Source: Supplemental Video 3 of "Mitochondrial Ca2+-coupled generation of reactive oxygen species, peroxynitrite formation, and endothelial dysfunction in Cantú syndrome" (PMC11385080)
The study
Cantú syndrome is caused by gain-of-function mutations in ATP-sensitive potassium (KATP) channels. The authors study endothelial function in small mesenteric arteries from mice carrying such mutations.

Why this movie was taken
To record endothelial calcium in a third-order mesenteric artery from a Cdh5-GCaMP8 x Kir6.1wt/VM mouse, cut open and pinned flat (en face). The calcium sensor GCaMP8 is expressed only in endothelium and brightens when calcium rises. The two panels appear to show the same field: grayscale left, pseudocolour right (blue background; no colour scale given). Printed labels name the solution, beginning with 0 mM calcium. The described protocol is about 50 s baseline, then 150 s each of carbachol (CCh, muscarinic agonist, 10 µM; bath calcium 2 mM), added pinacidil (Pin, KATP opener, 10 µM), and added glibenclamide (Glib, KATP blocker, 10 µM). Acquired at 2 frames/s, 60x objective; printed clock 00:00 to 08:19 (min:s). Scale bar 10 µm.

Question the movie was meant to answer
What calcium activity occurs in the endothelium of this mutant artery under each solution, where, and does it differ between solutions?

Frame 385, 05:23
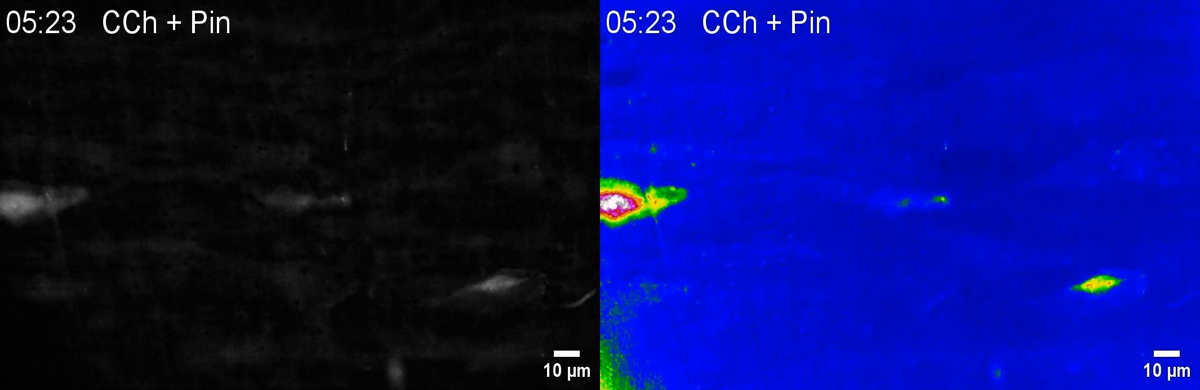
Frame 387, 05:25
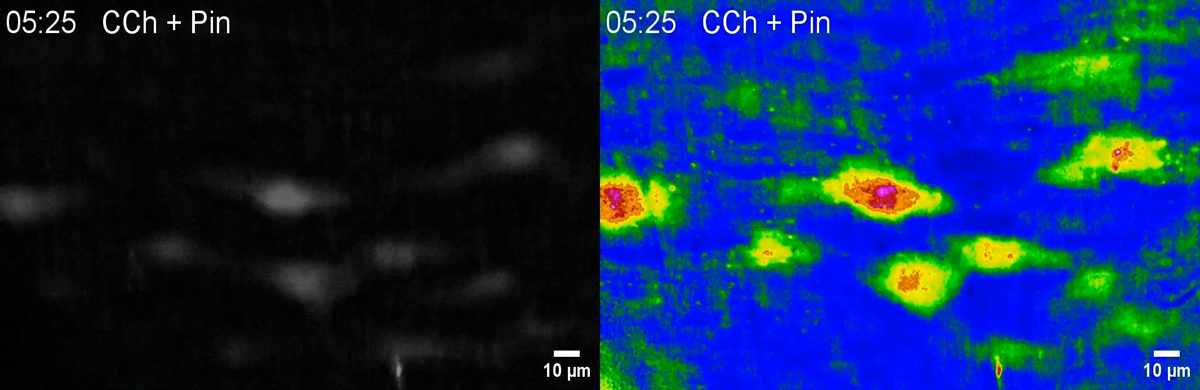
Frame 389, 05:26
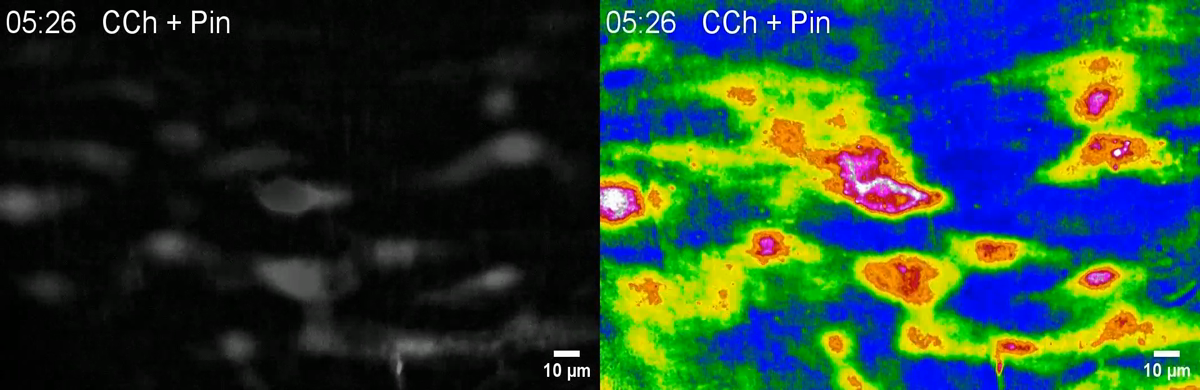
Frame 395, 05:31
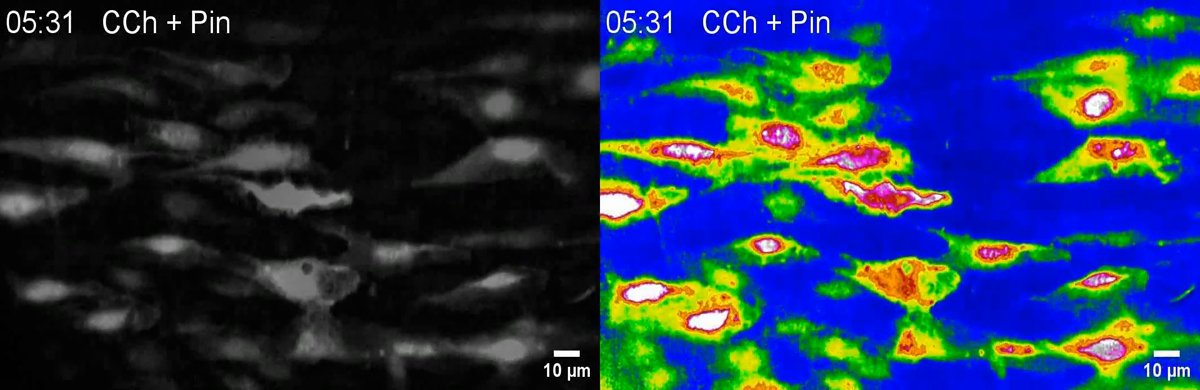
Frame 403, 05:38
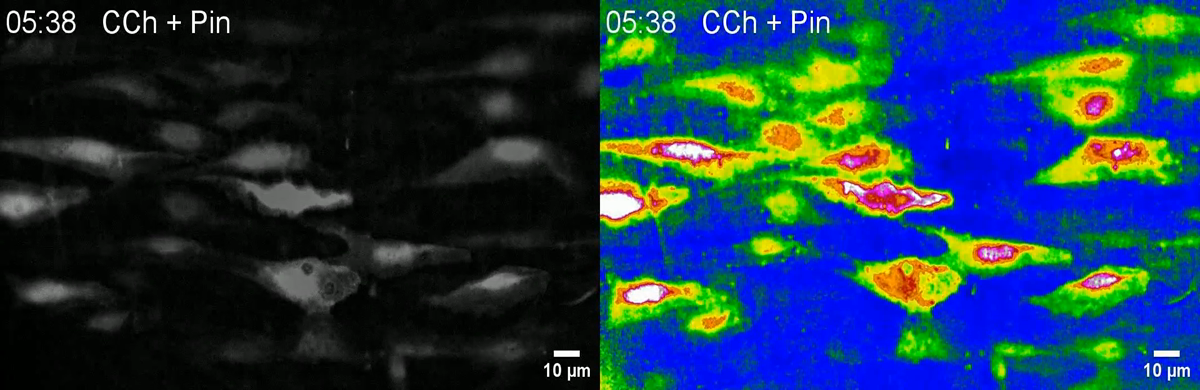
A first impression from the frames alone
The sparse stretch printed after 06:40 was probably recorded before the widespread calcium rise printed at 05:25, so the rise may belong to late glibenclamide. Seen: a fine speck above the raised-centre cell is present by 05:00, stays to 05:23 and sits in the same place from 06:40 to 08:19, but is not evident at 06:11-06:39. A different spot near the field corner grows from about 05:38 to 06:08, stays strong to 06:39, and is missing from 06:40. A bright fleck at the far margin strengthens between 06:40 and 07:36 and is already strong at 05:25. Resting structure and map background at 06:40 match 05:23 and the lone 05:24 view. Inference: the recorded order was probably 05:23, then the 06:40-08:19 stretch, then the shared rise with its decay, then the 06:10-06:39 stretch. With the described drug times, the rise would then fall roughly 75 s into glibenclamide, and the drop in event rate would begin under pinacidil. That would reverse the tempting reading that a KATP opener drives a collective rise and a blocker silences it. The true drug state stays unknown until the raw data are checked.

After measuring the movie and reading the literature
Artery calcium movie appears assembled out of order
Fixed marks in the tissue show that the quiet last 100 seconds of one artery movie most probably belong directly after 05:24, not at the end, so this recording and the matching published trace cannot safely show which drug was present during the big shared calcium rise.

What cannot be tested comes first: without raw timestamps, neither the true order of this recording nor the drug present at each moment can be proven.

The movie seems to tell a clean story in one mutant artery: scattered calcium events under carbachol, one shared rise across many cells under the KATP opener pinacidil, then quiet under the blocker glibenclamide. I asked whether the frames are in recorded order.

There are cuts. Field structure breaks at 440/441, 476/477 and 595/596. At 476/477 a lit cell loses 44 grey levels in one frame, where its next largest fall is 9, and another cell goes dark at 385/386. Frame 416 is a stray that looks like frame 440 although its neighbours join smoothly.

The quiet final stretch (477-595) continues 385/386, not the frames printed before it. Splitting the never-strongly-lit tissue into 74 tiles, its start is nearer the end of the first stretch than its printed predecessor in 67 of 74, and the end of the first stretch is nearer to it than to its printed successor in 72 of 74. The colour background agrees, 1.8 against 31.6 levels. I put the displacement at about 75%. The main rival, at 20%, is that tissue lost focus during the rise and was reset at the cut. One number favours caution: the match is no better than the best same-distance match inside the first stretch (0.798 against 0.826).

Where the shared rise belongs is open. Its start is nearer the end of the quiet stretch than the end of the first in only 49 of 74 tiles, and 44 of 74 against frame 386. The next stretch, 441-476, does not join directly to the end of the rise by fixed structure (17 of 74). The reader's full order is therefore not established. If nothing were missing, the rise would begin about 74 s into glibenclamide, but cuts imply missing time and no solution change is seen in the quiet stretch. I give that reading 25%. Some of the reader's speck evidence was also overstated.

Fig. 5B appears to plot this recording in printed order, with a vertical drop near 400 s that matches the cut. The passages read do not mention it. Neither of two other movies shows such a stretch. Pooled results from six arteries per group were not tested. Shared endothelial calcium waves are already known (PMC12243451; PMC10952239).

This is a probable sequence artefact in one recording, not new biology, and its cause is untested.

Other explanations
1. Printed order is right; tissue or focus moved during the shared rise and was reset at 476/477, perhaps with an unmarked pause. For: B starts blurred and ends sharp; the corner spot is focus-dependent; resemblance at a 91-frame lag occurs inside A too (max 0.826). Against: the reset must fall exactly on a cut and restore specks, streaks and colour background together; 67 of 74 tiles. About 20%.

2. Dropped frames or pauses only, with no displaced block. For: Video 1 has steps at solution changes. Against: frame 416 is displaced by about 24 frames, and three cuts are not at printed solution changes. About 5% alone.

3. mp4 encoding fault. Against: Fig. 5B shows the same order and vertical drop. Under 2%.

4. B and C are from before the drugs. Against: similarity to frames 1-60 is only 0.20-0.44. Under 5%.

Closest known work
Nearest opened: PMC11385080 (passages, Figs 4, 5, S8, S9): plots the same recording in printed order; what is left as new is only that the order is doubtful.
PMC12243451 (passages opened): regenerative IP3-driven cell-to-cell calcium waves in intact resistance-artery endothelium; same kind of shared rise, different trigger, nothing on KATP in the passages returned.
PMC10952239 (passages opened): PAR2-evoked multicellular endothelial waves, distinct from muscarinic ones; different stimulus.
No correction found in one search; one search on movie-sequence integrity returned nothing relevant.

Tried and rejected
Background brightness as a bleaching clock: too coarse in 8-bit, and C has different contrast.
Single specks as one-way clocks: several are focus-dependent.
Colour background to place B: useless, B is lit.
Solution-change step in D near the predicted glibenclamide time (500-515): none clear; the lowest lag-1 value is 0.90 at 506/507. Pinacidil change at 238: no step here (0.97), though Video 1 has one, so absence of a step is weak evidence.
Direct B-to-C join: 17 of 74 tiles, came out against.
No rule found for lone frames 386, 416 and 596.

